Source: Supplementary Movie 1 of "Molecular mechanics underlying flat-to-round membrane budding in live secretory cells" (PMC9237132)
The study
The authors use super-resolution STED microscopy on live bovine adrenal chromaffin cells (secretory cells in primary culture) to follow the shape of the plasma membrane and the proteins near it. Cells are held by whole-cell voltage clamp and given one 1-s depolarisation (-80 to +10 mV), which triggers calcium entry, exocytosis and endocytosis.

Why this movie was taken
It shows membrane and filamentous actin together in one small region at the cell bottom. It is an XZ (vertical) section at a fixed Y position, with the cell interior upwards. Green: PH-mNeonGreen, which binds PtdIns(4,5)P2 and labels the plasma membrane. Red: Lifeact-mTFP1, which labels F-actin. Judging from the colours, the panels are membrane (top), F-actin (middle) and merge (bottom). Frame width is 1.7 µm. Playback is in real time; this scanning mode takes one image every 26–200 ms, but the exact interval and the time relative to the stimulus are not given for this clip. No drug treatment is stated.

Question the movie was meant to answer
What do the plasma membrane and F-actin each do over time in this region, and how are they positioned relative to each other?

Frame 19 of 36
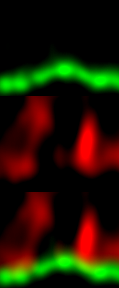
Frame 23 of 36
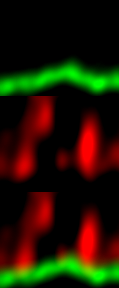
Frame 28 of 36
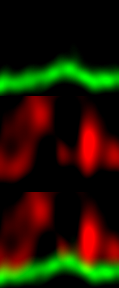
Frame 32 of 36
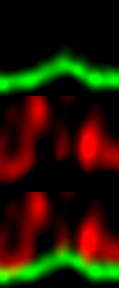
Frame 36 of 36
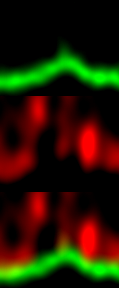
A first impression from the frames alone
The axial actin strand seems to assemble from two ends, and the fold is deepest after they join. Seen: faint Lifeact signal enters at the cytoplasmic top of the corridor in frames 30-32 while the crest spot elongates upward. By frame 33 the two are continuous, and the strand strengthens through frame 36. The fold is most pointed and highest in frames 33-36. Inference: the membrane-attached actin may be captured by, or may capture, deeper cortical filaments, rather than one filament simply growing outward from the membrane. Joining a membrane anchor to a deep anchor would let tension act along the fold axis. The fold already begins steepening around frames 29-31, before the join is complete, so the link could reinforce or follow bending started by something else.

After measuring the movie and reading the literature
Actin strand fills in after fold starts
In one fold in one secretory cell, a faint actin strand above the fold became visible from the membrane end and from the deep end and looked continuous within about three frames, and the membrane had begun its late rise before that, but whether two actin pieces really joined, and whether the strand pulls, is untested.

What cannot be tested comes first. Only one event, in one cell and one plane, carries Lifeact over time. There is no neighbouring section, perturbation or force for it, so capture and tension remain untested.

What is seen: the plasma membrane folds inward between two actin bundles, with a small actin spot on the crest. The spot begins to elongate inward at about frames 25-27, the fold starts its late rise at about 27, deep signal at the frame top at about 28-29, and the corridor between fills from 30. The U-shaped profile at frame 32 is not simple brightening of one strand. Thus the reader's description, filling from two ends with the fold highest afterwards, holds in 1 of 1 event.

Several measurements limit it. The closing frame depends on threshold: a faint link hugs the left bundle from frame 30, the link is clear at 33, and at a high level it closes only at 36. The last gap is at or below the axial resolution. The lower piece is first a shoulder of the left bundle, which retreats as the valley opens. The fold had done 43-85% of its late rise by closure, depending on threshold, and had risen earlier with no corridor actin displayed. Sharpening after closure is no larger than earlier fluctuation, so no effect of joining is shown. Visible joining did not start the late rise; actin below the clipped floor, or the crest actin itself, could have.

The reading I favour is a strand from the surrounding actin cage peeling or sliding into the section. Actin surrounds a fold in neighbouring planes at another site. In Movie 2, dynamin gaps beside the fold wall close and re-open repeatedly; being another protein, this is a caution, not a negative control. True joining stays possible, as does inward growth of one filament, which fits the early crest signal but not the early deep signal.

The source paper plots this event in Fig. 1f, reports a tip-attached filament with its other end moving into the cytosol, and proposes anchoring in deeper actin; its 2024 review repeats this. Fig. 7 adds a point-pulling model without actin data. What is left is the two-ended filling and the order of onsets, which I did not find in the passages read. Search-Capture-Pull is the nearest mechanism outside endocytosis.

A neighbouring Y section already holding a complete strand before frame 30 would refute joining.

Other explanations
1. True joining of a membrane-attached and a deep segment, then tension (about 18%). For: both ends rise before the middle (P≥0.99 in bootstrap), two offset pieces become one line. Against: 1 event; top end cut by the frame edge; continuity frame depends on threshold (f30-36); last gap below resolution; the sharpening after closure is within earlier fluctuation.
2. One filament growing or moving inward from the tip, as the authors word it (about 17%). For: crest actin rises first, about f25-27, before fold height in most resamples (P=0.995) and before the top. Against: top rows brighten before rows 10-20.
3. Display, drift or splice artefact alone (about 5%). For: clipped floor, membrane Z steps at 22→23 and 27→28. Against: red walls do not shift at those steps, total red does not fall in f27-36, mid-corridor ends at about 66 units from 0.
Does joining start the bending? Visible joining does not: height onset precedes mid-corridor actin in all 400 resamples. But actin under the clipped floor could have been present earlier, and crest actin itself rises before the fold, so actin in general is not excluded as the initiator.

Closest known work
Nearest: PMC9237132 (source, opened in passages): same event, tip-attached filament and the two-anchor pulling idea. Left as new: only the description that this strand fills from both ends, and the onset order crest actin, fold, deep actin, middle, in 1 event.
PMC10761761 (opened, passages): 2024 review by the group; repeats tip attachment and anchoring in the cytoplasmic network; no two-ended filling in passages read.
PMC5614989 (opened, passages): Search-Capture-Pull; same capture-then-tension logic, in yeast cytokinesis and reconstitution, no membrane fold.
PMC9576739 (opened, passages): mammalian clathrin sites; argues edge pushing against apical pulling.
PMC5013665 (opened, passages): chromaffin STED; actin supplies membrane tension for merging vesicles.
PMC6190647 (opened, passages): Lifeact in chromaffin cells; local cortical expansions and retractions, consistent with cage rearrangement.
PMC7041948 (opened, one passage), PMC9217951 (search abstract only): branched actin at clathrin pits.

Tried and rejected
Uniform brightening under a constant floor: rejected. Rigid shift of actin: at most 1 px per step in each axis. Bleaching: total red does not fall over f27-36. Visible join as trigger of bending: rejected by onset order, subject to the display floor. Late sharpening of the crest by the join, kept in my first draft: dropped, the step is not exceptional. Single figure of '80% of the rise before closure' in the draft: replaced by 43-85% by threshold. Lead-lag correlation: too few points. Absolute time: frame interval not recoverable.

